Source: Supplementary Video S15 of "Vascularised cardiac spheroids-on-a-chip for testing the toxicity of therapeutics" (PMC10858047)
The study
The authors make spheroids from human iPSC-derived cardiomyocytes, primary human cardiac endothelial cells and cardiac fibroblasts (4:2:1, 3800 cells plated per spheroid). They keep them in suspension in low-attachment plates or embed them in microfluidic chips with a network of endothelial cells, and compare their response to vandetanib, a tyrosine kinase inhibitor.

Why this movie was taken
It is the recording before drug in a set of three (before, 3 min and 120 min after 10 µM vandetanib in DMSO), at day 10 of the experiment. The supplement says the spheroid is in a chip, but gives the same caption to Videos S12-14; the file order and the free, round spheroid suggest suspension culture instead, so the setting is unsure. Single bright-field view, 10x objective, no fluorescent marker. Filmed at 60 frames per second according to the methods; the file's playback timing is not stated. No clock or scale bar.

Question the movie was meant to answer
What movement, if any, does the spheroid show before the drug is added, and how often?

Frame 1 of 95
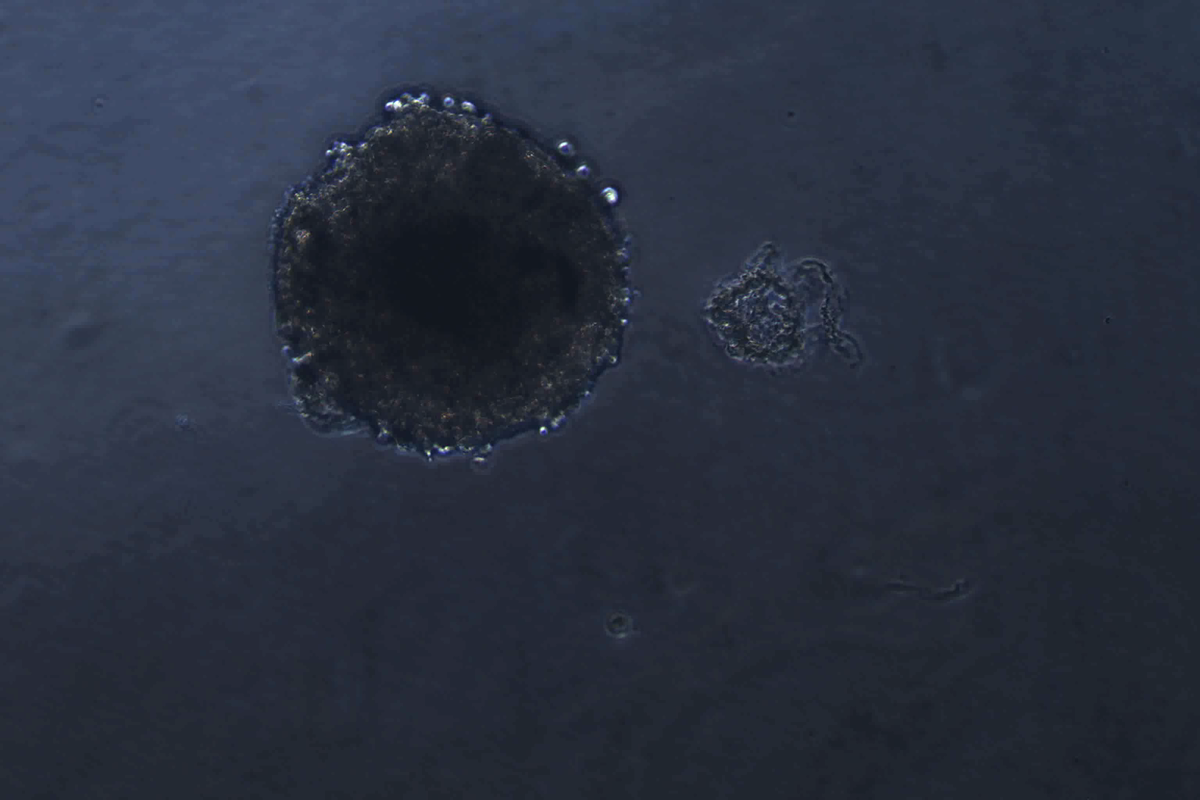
The cells here have packed into a single cardiac microtissue: iPSC-derived cardiomyocytes that generate force, with endothelial cells and fibroblasts that supply paracrine signals and matrix. In such tissues, some cardiomyocytes typically depolarise spontaneously, gap junctions pass the action potential to their neighbours, and calcium entry triggers release from the sarcoplasmic reticulum, so that sarcomeres shorten together and the whole spheroid twitches. Vandetanib inhibits VEGFR, EGFR and RET kinases and is known to block hERG potassium channels and prolong repolarisation, so it could alter rhythm as well as endothelial survival. This recording sets the drug-free baseline of movement and its rate.

At day 10 the cells form a compact, nearly round body with a continuous margin, which shows that they adhere well to one another. Its centre passes almost no light, as expected where tissue is thickest; that opacity alone cannot reveal a necrotic core. Rounded, refractile cells cling to the rim, probably loosely attached, shed or dying, and a small, loose clump lies apart, perhaps cells or debris that never joined. No sprouts or surrounding vessel network are evident, which fits suspension culture without proving it. One frame cannot tell whether the spheroid is contracted, relaxed or quiescent; the rim and surface granules will serve as landmarks for any twitch.

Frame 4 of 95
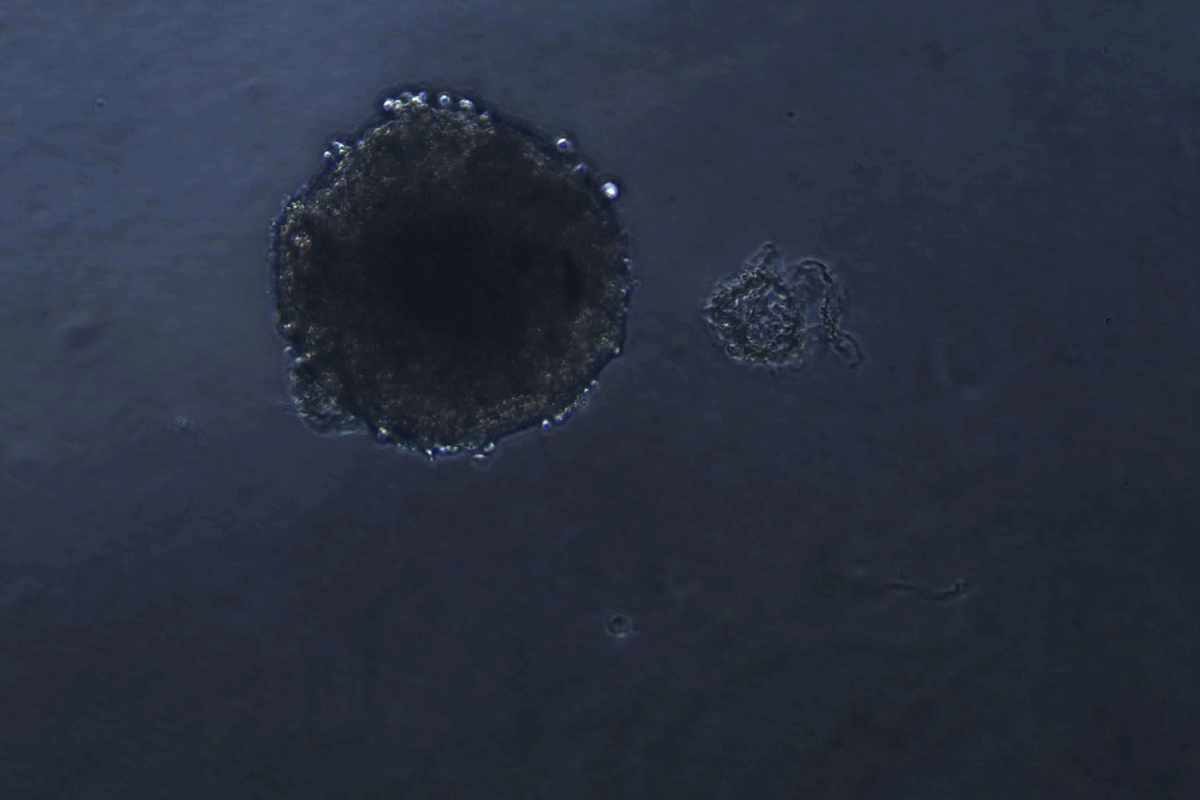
The spheroid moves as one mechanically connected tissue, most simply explained by its cardiomyocytes actively contracting or relaxing together. The margin facing the loose clump slides furthest, by nearly 3% of the spheroid's width. The rounded cells on the upper and far rim shift about half as far in the same rotational sense, and the margin with the small lobe moves least, so the body turns by about one degree rather than shrinking evenly. The separate clump stays put, which argues against stage movement or flow carrying everything along. Most of the shift comes early in the interval and then slows.

Granules and one rim cell also change brightness, probably because the tissue tilts slightly through focus. Such turning would fit force that is unequal across the tissue, or an attachment on the lobed side; neither can be seen directly. One of the saved frames here repeats the one before it, so saved frames do not match camera exposures one for one and the true time spanned is unknown. Without a resting reference, this could be either late shortening or relaxation, and one movement gives no beat rate.

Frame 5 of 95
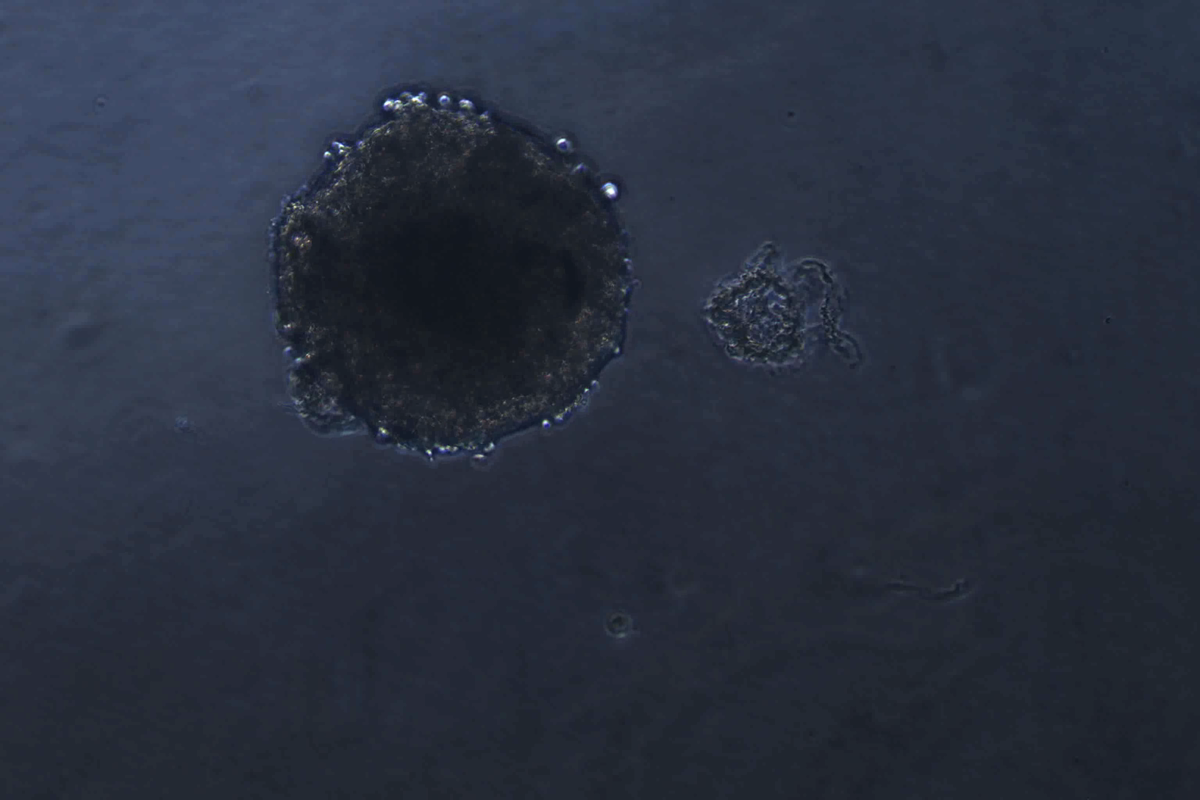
The spheroid holds almost still over this single frame. The rounded cells on the upper and far rim, the lobe and the surface granules all keep their positions and spacing, with no change beyond frame-to-frame flicker. The movement seen earlier has therefore slowed to a near stop, without reversing so far.

A pause like this fits either of two states. The cardiomyocytes may be near peak shortening, where cross-bridge force is balanced by the tissue's elastic recoil, or they may have finished relaxing as calcium is pumped back into the sarcoplasmic reticulum and out of the cell. A quick return toward the starting position would favour the first, a long stillness the second. One saved frame, of uncertain true length, cannot decide between them or say anything about beat rate.

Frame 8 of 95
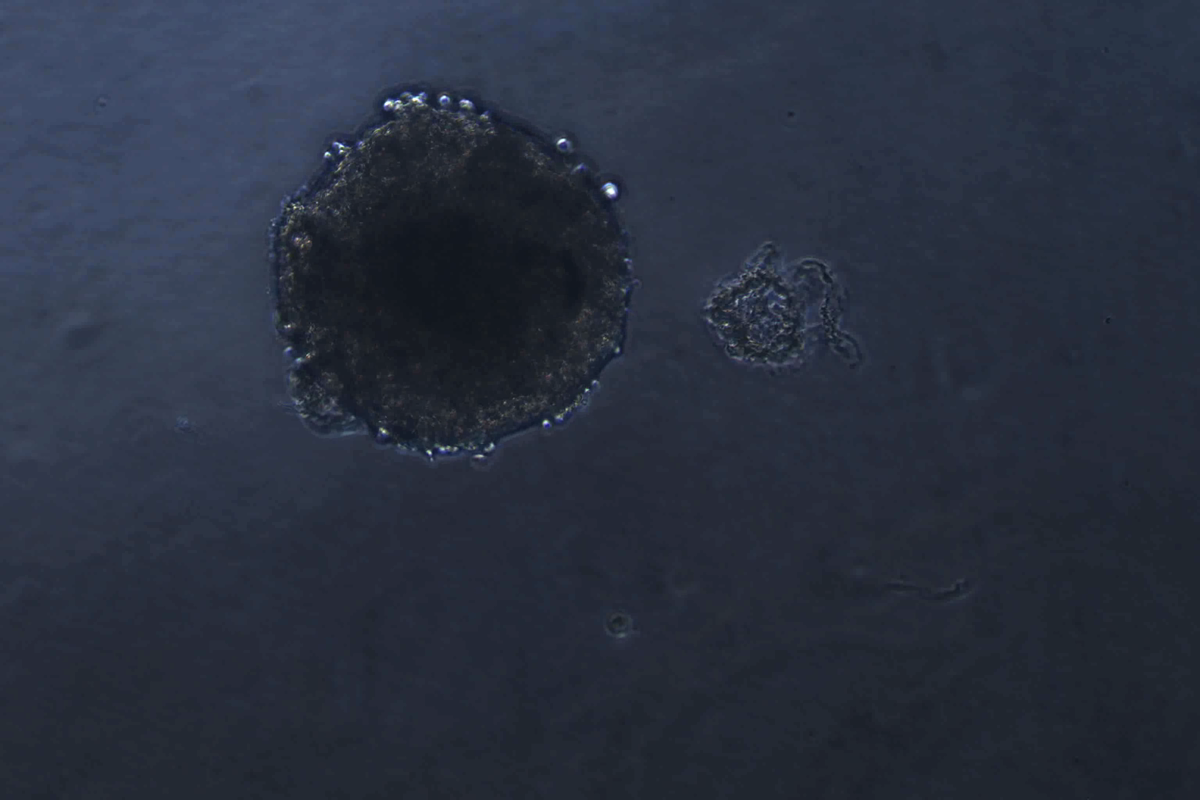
The spheroid stays at rest in its new position: the rounded rim cells, the lobe and the surface granules keep their places through the interval, with no recoil and no renewed shift. The pause now covers about four frames.

This lack of a quick return slightly favours the view that the earlier movement was the end of relaxation, leaving the cardiomyocytes in diastole with their cytosolic calcium low and few cross-bridges attached. It is not decisive, because movement near peak shortening can also be slow enough to look like stillness, and the true time between these frames is uncertain. A passive settling of the tissue also remains possible until the movement repeats. No second movement has occurred, so the beat rate is still unknown.

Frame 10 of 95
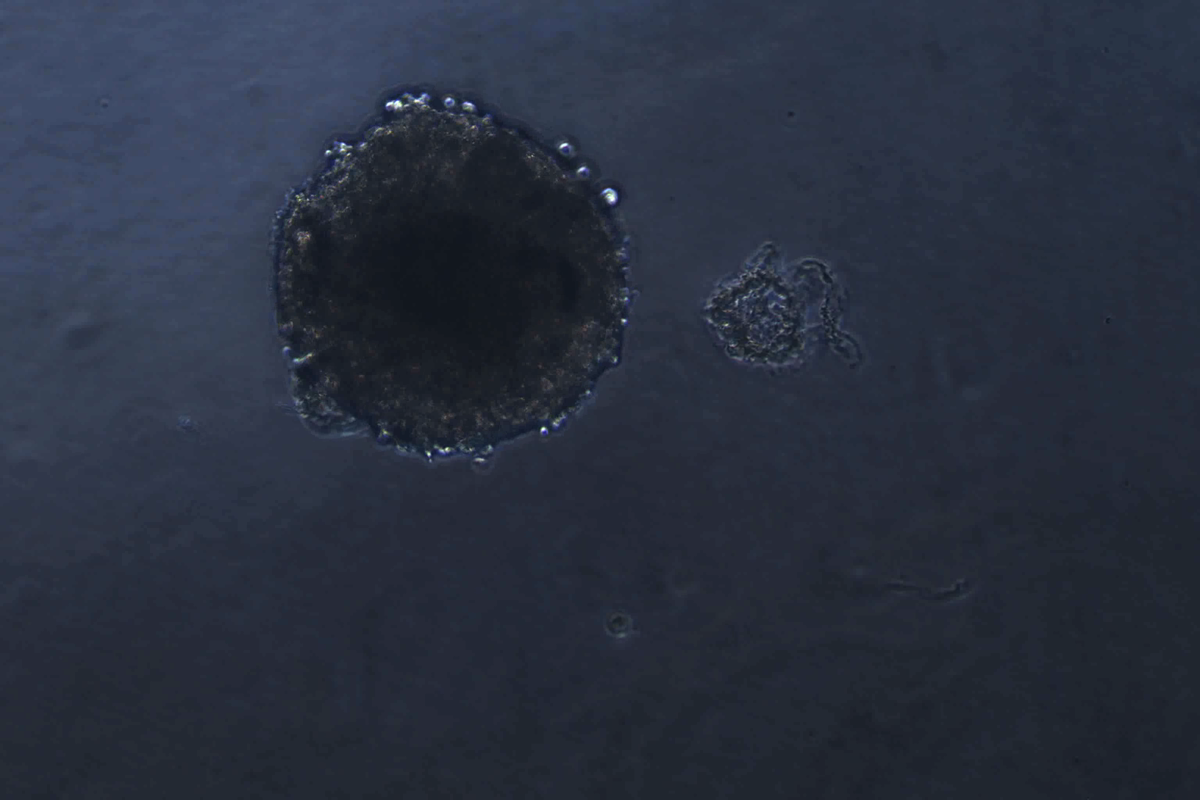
The cardiomyocytes are pulling or releasing again: the spheroid moves after its pause, and the motion crosses the tissue unevenly. The margin facing the loose clump, with the lower margin, slides first, almost all within one frame and by nearly 3% of the spheroid's width. The opposite flank bulges outward by about 1% in that same frame and is back in the next, while the upper rim cells then follow along the margin toward the clump. The lobe moves little and the clump stays still, so the body mainly turns, by about one degree, rather than shrinking.

Movement, pause and movement argue against passive settling and fit calcium-driven cross-bridge cycling, perhaps with force unequal between regions. The facing margin is now back close to where it lay in the first frame, so the tissue seems to move between two positions. The staggered motion could be mechanical, since electrical spread would need a calcium or voltage signal to show.

The abrupt start from stillness favours a new contraction, which would make the pause diastole, but relaxation after a held contraction remains possible. The rate remains unknown.

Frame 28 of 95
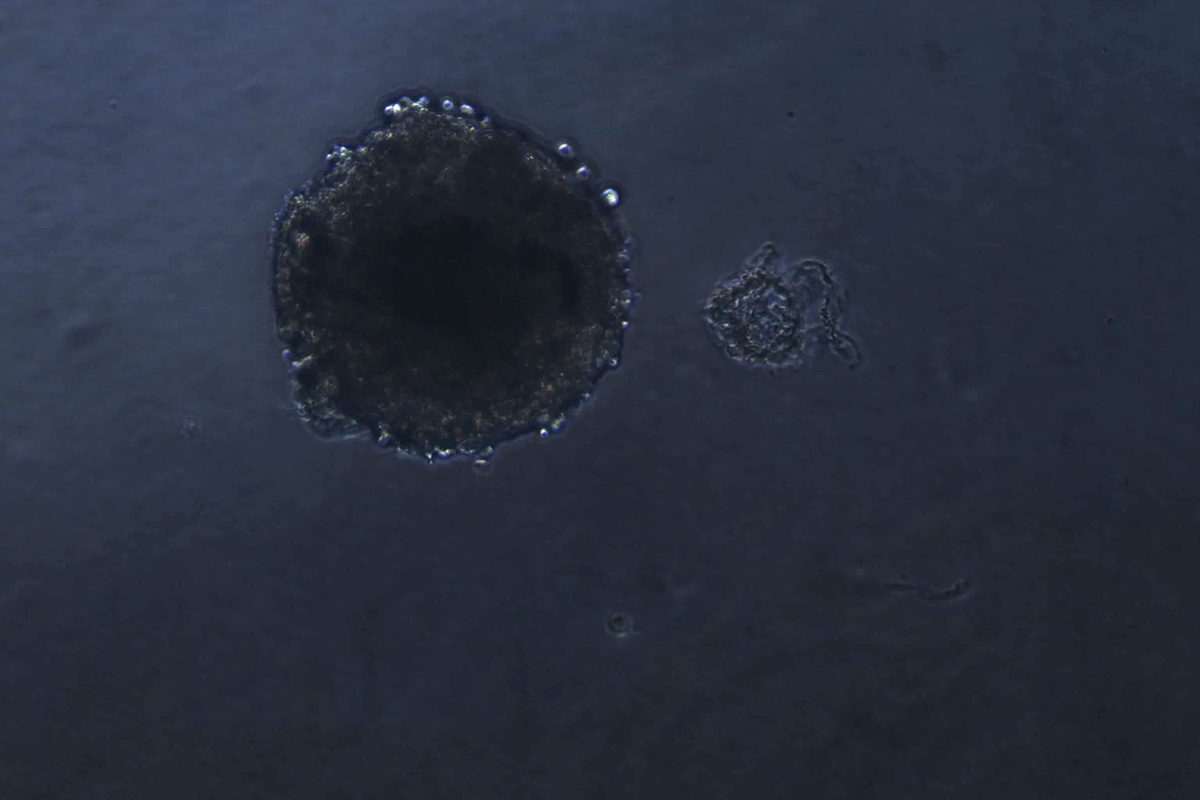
The cardiomyocytes keep working in a repeating cycle, and the tissue's overall state is unchanged. The same rounded cells sit on the rim in the same order, the lobe remains, and the separate clump stays still. Since the last frame the tissue has returned to rest, made one full excursion and begun another, which this frame catches near its peak. Both flanks lie very slightly further out than before, a small difference in phase within the excursion rather than growth or swelling.

A small rounded cell on the upper rim toward the clump is dim while the tissue is still and bright during each excursion, probably because the tissue tilts it through focus. In the full excursion the lower margin and the lobed corner move first, drawing toward each other while the upper rim is still at rest, so shortening may begin near that lower pole. The tissue leaves stillness abruptly and returns with a slower tail, as expected if calcium switches cross-bridges on quickly and the tissue relaxes more gradually. The still phase is therefore probably diastole.

The cycle lasts roughly nine frames. At 60 frames per second that would be over six beats per second, far above the 54 per minute reported for human stem-cell-derived cardiac microtissues containing the same three cell types (PMC4922542). About one saved frame in four also repeats its predecessor, so the saved frames are probably spaced further apart than that.

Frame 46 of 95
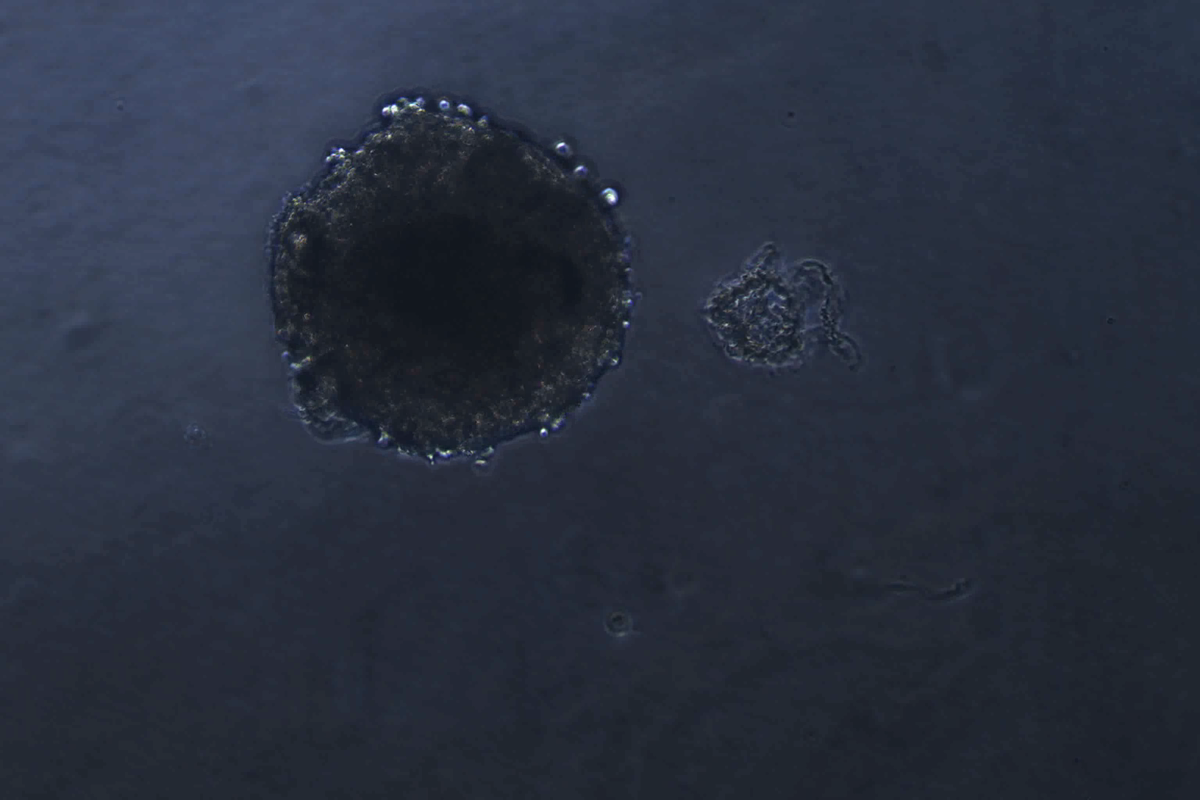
The cardiomyocytes keep up the same beat, still over roughly nine frames, so the drug-free rhythm looks regular so far and the tissue is otherwise unchanged. Since the previous frame the tissue has settled, made one more excursion, stayed still for about six frames, and has just started the next. This frame catches that start: the flank opposite the loose clump bulges outward by about 1% of the spheroid's width, the facing margin has slid about 2.5% along the rim, and the small rim cell has brightened. In the excursion before, the upper rim cells slid toward the clump only after these changes. The flank then came back inward and the cell dimmed as the tissue settled.

The brief excursion is most likely the twitch and the long stillness diastole, with calcium low. At its start the lobed corner and the facing lower margin draw together by 2 to 3%, so cross-bridges probably shorten that lower pole first. The outward bulge of the flank would then be passive, tissue displaced or tilted by force elsewhere.

Force or tethering therefore seems uneven. A rate in beats per second still needs the true frame spacing.

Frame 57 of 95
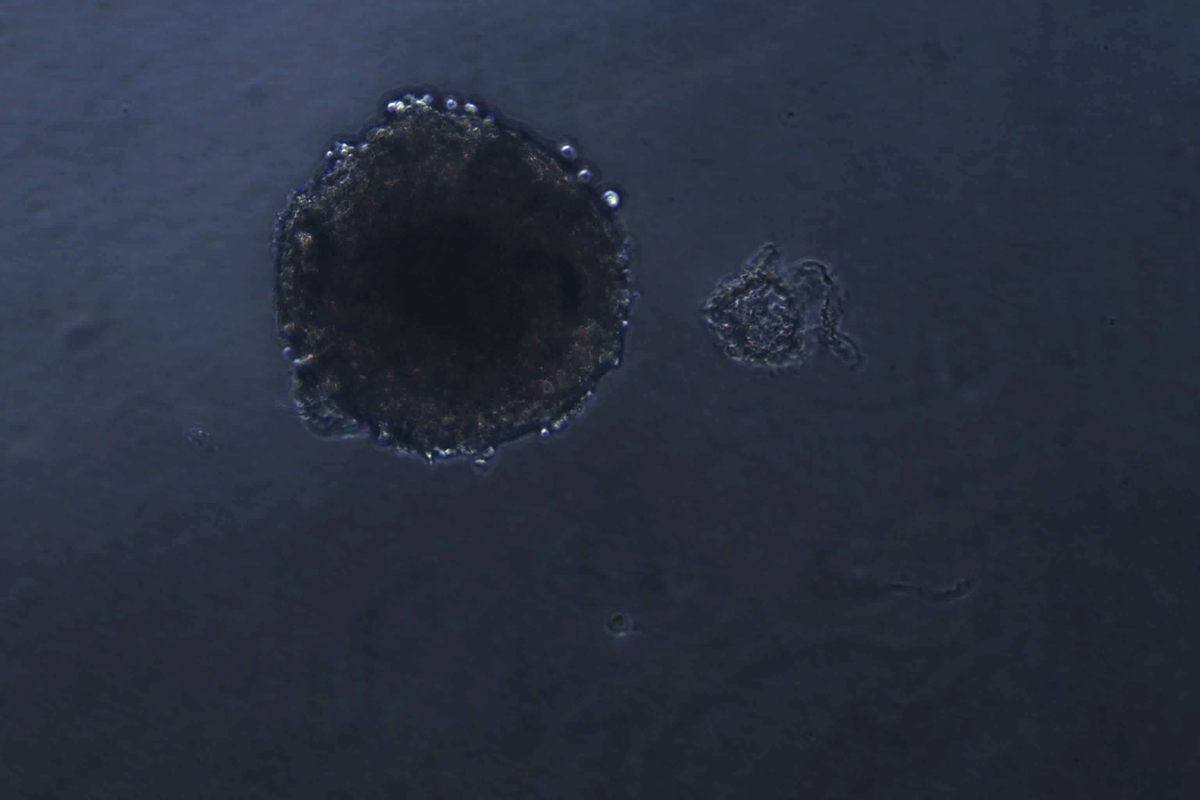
The cardiomyocytes go on contracting with no sign of fatigue, arrest or remodelling: the same rounded cells cling to the rim in the same order, the lobe persists and the separate clump stays put. The tissue completed one twitch, rested for about five frames and twitched again. The previous frame caught the start of a twitch, and this one is later in the next. The flank opposite the clump has recoiled from its early outward bulge, so it lies inward by roughly 2% of the spheroid's width, and the upper rim cells have slid toward the clump, while the facing margin and lower edge are displaced about as far in both. The regions thus reach their extremes at different times, probably because force or tethering is uneven.

The small rim cell dims through the rest and brightens as the flank bulges outward, nine frames after its last brightening, which fits the same rhythm. It stays bright after the flank has recoiled, so it probably reports tilt over the whole excursion rather than the bulge alone. Between beats the tissue also lies slightly displaced from its early resting place, by about 1% of its width on the lobed side, so it is creeping slowly as it beats. If frames are widely spaced, even the nine-frame repeat may not be the true beat.

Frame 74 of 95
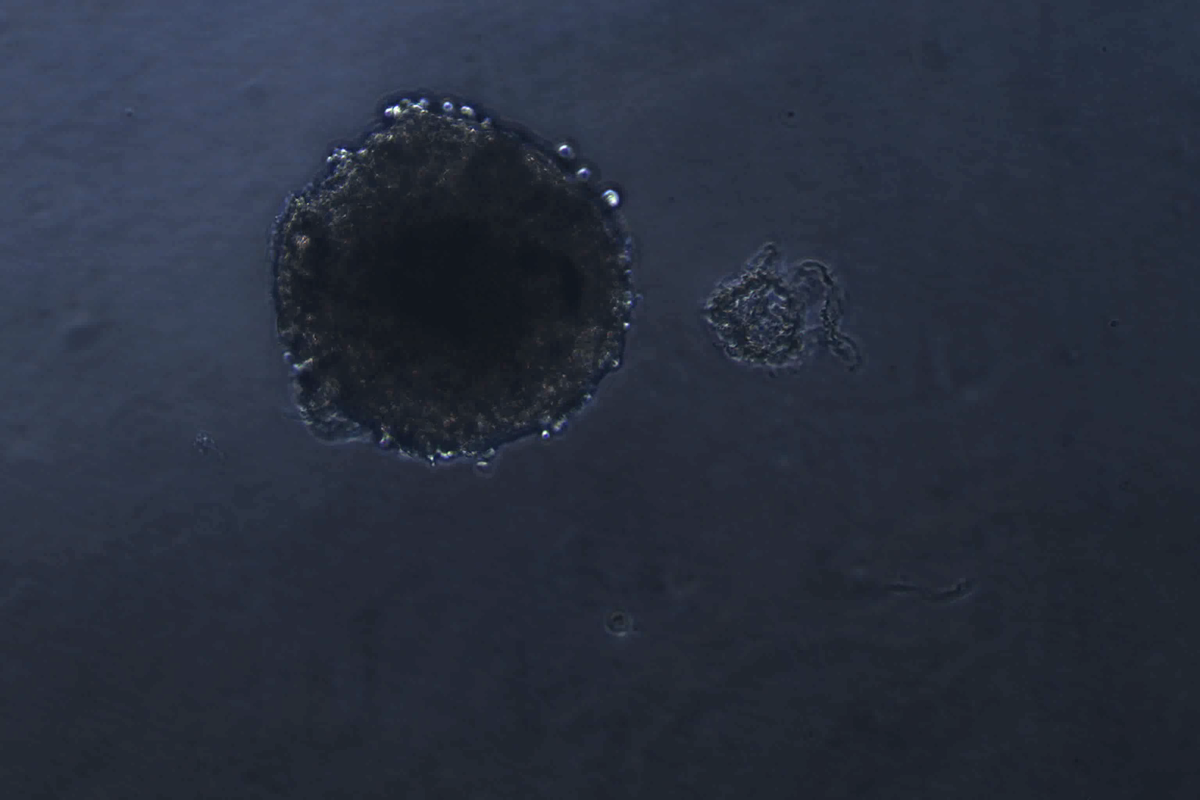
The cardiomyocytes keep the same drug-free rhythm, and the tissue is otherwise unchanged: rim cells, lobe and separate clump persist, with no sign of arrest, swelling or dissociation. Compared with the previous frame, the flank opposite the clump lies outward by about 1% of the spheroid's width and the upper rim cells sit slightly away from the clump, a phase difference rather than lasting growth.

In the latest cycle, the small rim cell dims while its larger neighbour slides slightly toward the upper rim, and both hold for several frames. The small cell then brightens as the flank reaches its outermost position. One frame later the neighbour slides back and the flank starts inward. The two sides therefore peak at different times, probably because unequal force or tethering makes the body rock, so no single landmark marks systole.

The brightening fits the nine-frame repeat seen since early in the movie, supporting regularity; true rate still depends on frame spacing.

